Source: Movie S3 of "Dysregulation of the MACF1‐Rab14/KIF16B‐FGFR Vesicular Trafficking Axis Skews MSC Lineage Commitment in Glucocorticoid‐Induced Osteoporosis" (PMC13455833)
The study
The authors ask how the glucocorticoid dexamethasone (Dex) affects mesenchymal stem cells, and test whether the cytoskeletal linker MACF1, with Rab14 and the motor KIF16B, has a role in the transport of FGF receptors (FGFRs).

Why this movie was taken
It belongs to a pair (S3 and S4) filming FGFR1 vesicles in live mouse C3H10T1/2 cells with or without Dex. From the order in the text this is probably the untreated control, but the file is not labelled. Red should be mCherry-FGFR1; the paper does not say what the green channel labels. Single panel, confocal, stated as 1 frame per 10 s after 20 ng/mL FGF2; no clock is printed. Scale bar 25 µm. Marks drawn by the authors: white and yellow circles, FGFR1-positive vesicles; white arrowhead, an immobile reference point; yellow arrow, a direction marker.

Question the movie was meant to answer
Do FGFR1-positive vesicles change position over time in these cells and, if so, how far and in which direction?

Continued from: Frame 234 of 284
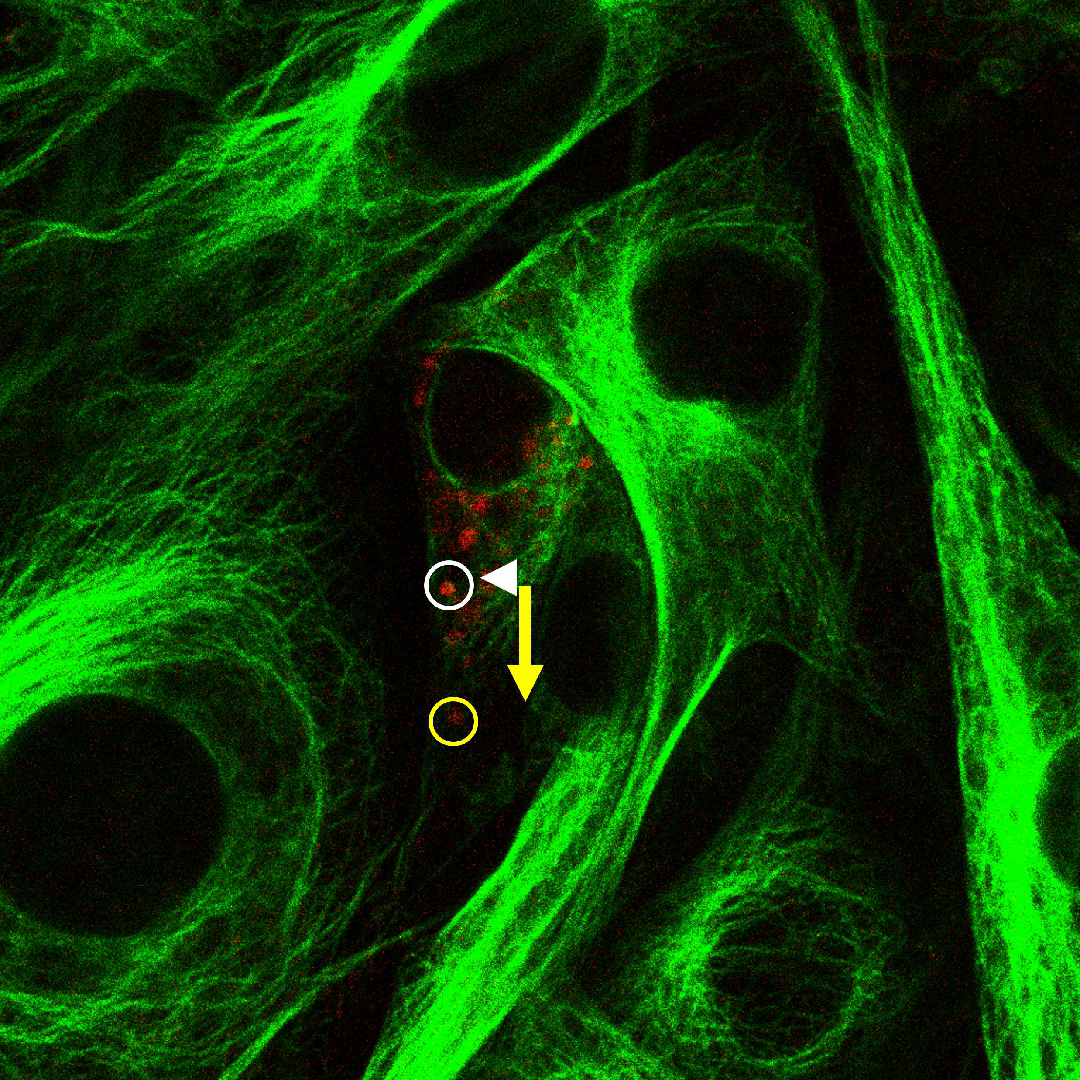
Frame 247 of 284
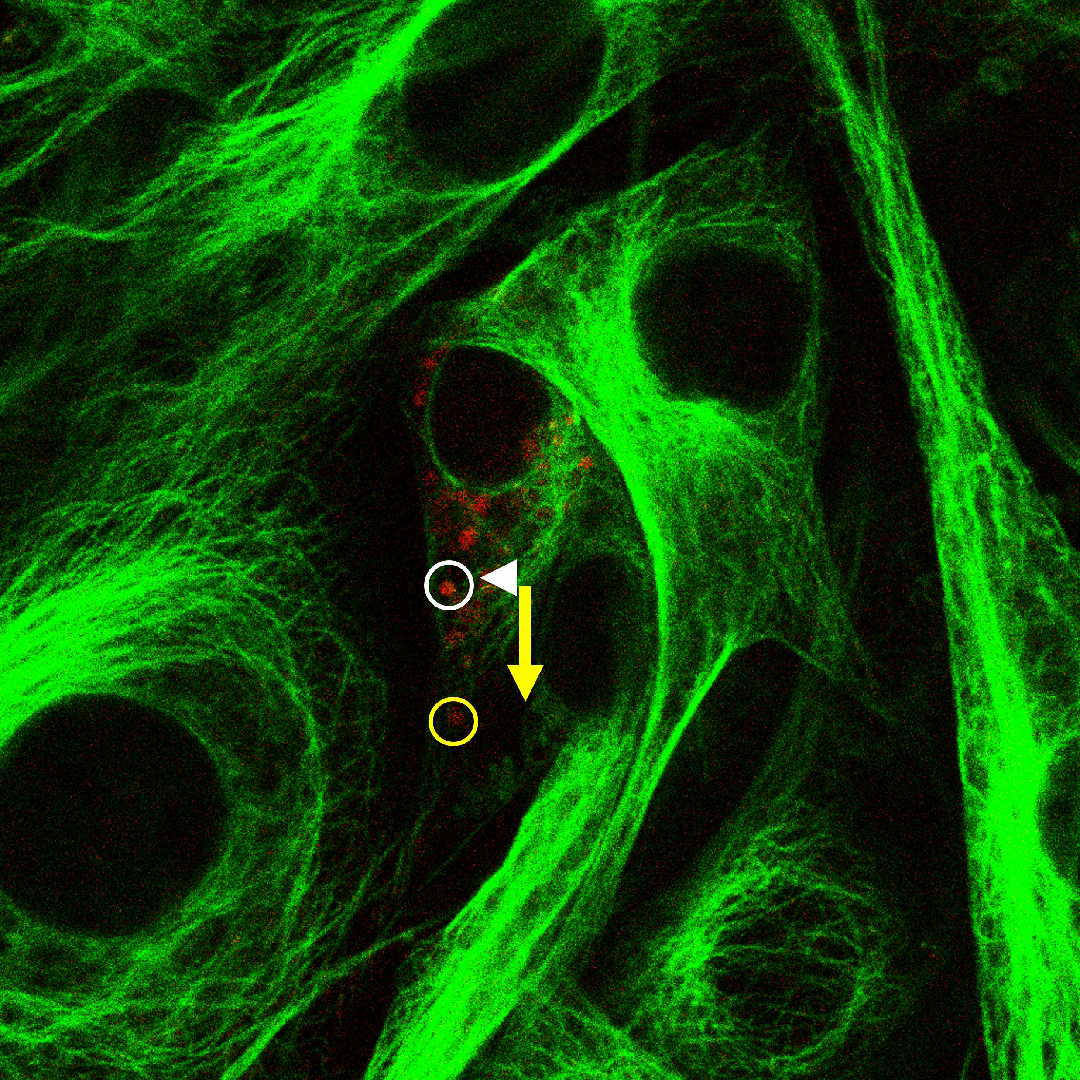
Only the filament network supplies new information here: fine strands shift in the neighbouring cells, and the blunt bundle end next to the expressing cell loses definition again, while the main bundles persist. Turnover or sliding of strands could do this, and so could another small focus change.

The FGFR1 signal is a repeat of the previous receptor image, with the same noise, placed beside a new network image. The unchanged positions of the yellow-circled punctum, the white-circled vesicle, the perinuclear clumps and the puncta at the nucleus's far edge therefore do not show that the carrier has paused, been tethered or lost its motor. For the same reason, the interval cannot tell whether the moving strands drag vesicles along with them.

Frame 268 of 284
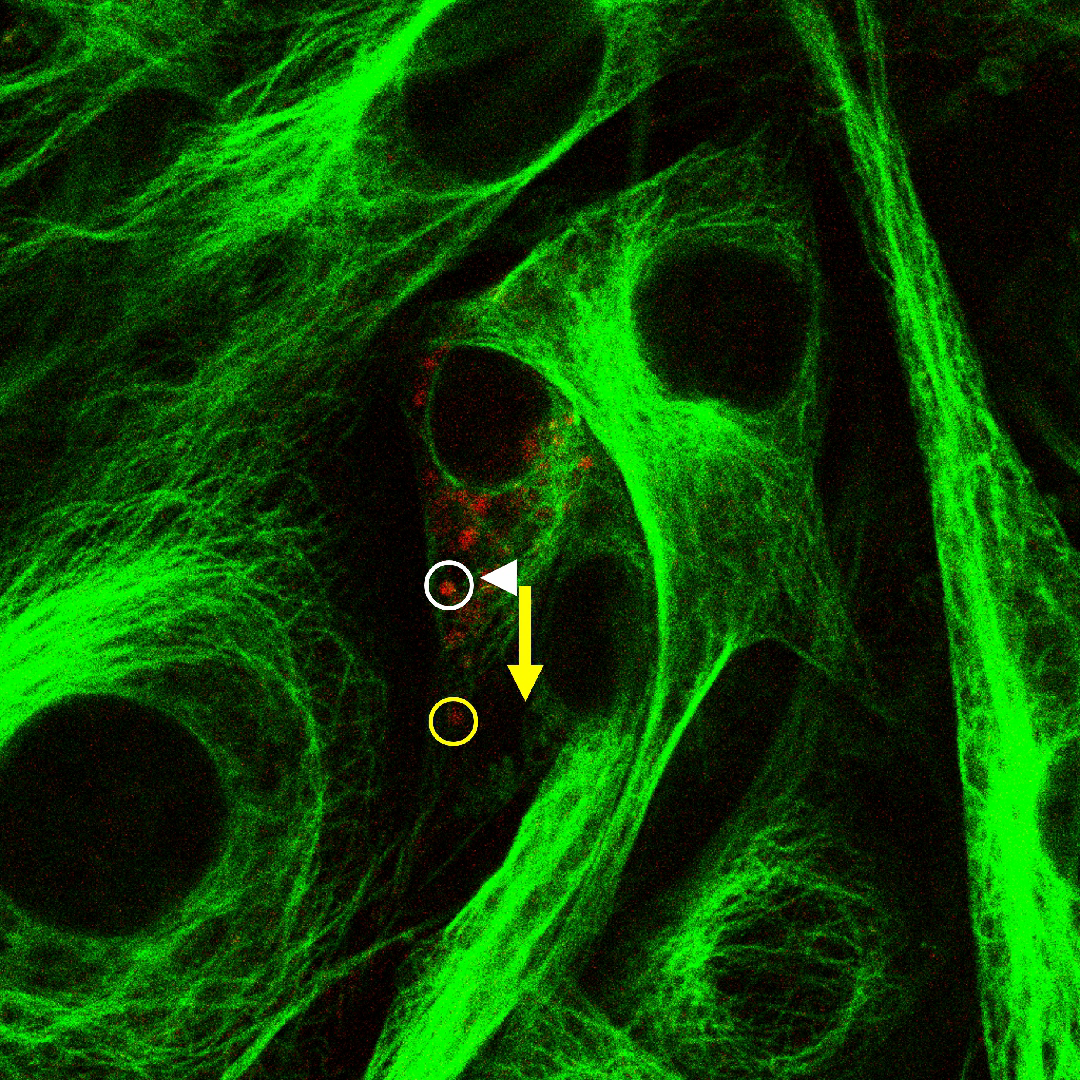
The FGFR1 carriers and the filament network show no change, because this is the same image held on screen; even the noise in the fine strands of the neighbouring cells repeats. It adds no evidence that the carrier has paused, docked or stopped.

If the circle follows one vesicle throughout, the moving part of the record, from frame 39 on, leaves it roughly 6 µm farther along the arrow from the white-circled vesicle. Almost all of that gain was made in a few late steps, while most other receptor puncta only jostled and one in the thin process crept the opposite way, toward the cell body. That fits intermittent outward transport of a single carrier, with kinesin pulling between pauses. It does not identify KIF16B, Rab14 or MACF1 as responsible, and it does not show receptor reaching the surface. One vesicle whose identity was uncertain at several steps cannot represent FGFR1 traffic across the cell.

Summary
FGFR1 reaches and leaves the surface of these mesenchymal stem cells in vesicles. In other work, KIF16B carries FGFR2 vesicles in a Rab14-dependent way (PMC10494930). Here mCherry-FGFR1 is concentrated beside the nucleus of one cell, within a filament network that is probably microtubules. Most receptor clumps jostle but keep their places, as tethered, crowded or bidirectionally pulled endosomes would.

From frames 39 to 143 the yellow-circled carrier makes reversing shifts without sustained outward travel. A possible first step comes at 156; from 169 to 221 it gains ground in steps, then slows by 234. Kinesin runs separated by pauses could do this, as could uneven diffusion. Over frames 104 to 169, a receptor punctum in the thin process creeps about 2.5 µm the other way, toward the cell body.

The file holds each picture for about 13 frames, giving only 17 pictures after the opening. At the stated 10 s they span under 3 minutes, not 47. Two of them (frames 52 and 247) repeat the previous receptor image beside a new network image, and the picture does not change after 247. The opening still matches the final network best and is as dim as the bleached late images, so it is probably a late picture, and the apparent inward jump by frame 39 is an editing effect. It shows the circled spot about 1 µm nearer the white vesicle than the last picture does, so a small step back may follow.

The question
The movie answers this partly. One FGFR1-positive carrier probably moves outward, along the arrow. Its distance along the arrow from the white-circled vesicle is about 6 µm at frame 39, 5 µm at 143, 6 µm at 169, 10 µm at 195 and 12 µm at the end, a net gain of roughly 6 µm. Before frame 143 the spacing changed by only about 0.5 µm per picture, so five outward steps in a row stand out. If pictures are 10 s apart, the run averages about 0.12 µm/s, with no step much above 0.2 µm/s. Endosomes on long runs elsewhere reach about 0.3 µm/s (PMC10494930).

The advance from 195 to 221 is the clearest; identity is uncertain around 143–182, and a faint spot stays near the carrier's former place to the end. Most other vesicles show little net travel. Motor, surface delivery and any Dex effect cannot be judged from this file.

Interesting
1. One carrier leaves (frames 169–234) while another moves inward (104–169) and neighbouring receptor clumps stay. Outgoing, returning and retained FGFR1 pools may coexist, perhaps kinesin- and dynein-driven carriers beside tethered endosomes. Vesicles carrying both KIF16B and dynein do run, pause and reverse in vitro (PMC10662051). Confidence is moderate for the difference, low for its cause. Track all puncta in 3D with Rab14, Rab11 and Rab7 markers, then deplete KIF16B or inhibit dynein.

2. The expressing cell's nucleus shifts about 1 µm between frames 91 and 268, mostly sideways to the carrier's path. The nucleus of the adjoining cell shifts nearly as far in a similar direction, so the two cells probably move together, and a link to the carrier is doubtful. Z-stacks with a nuclear marker, with and without MACF1 depletion, would test it.

3. The two receptor puncta in the thin process fade steadily, though the nearer one is still faintly visible at the end. Bleaching, shared by the receptor signal elsewhere, is the likeliest reason; defocus may add. Surface delivery has no support here. A pH-sensitive extracellular tag on FGFR1, imaged by TIRF, would reveal fusion.

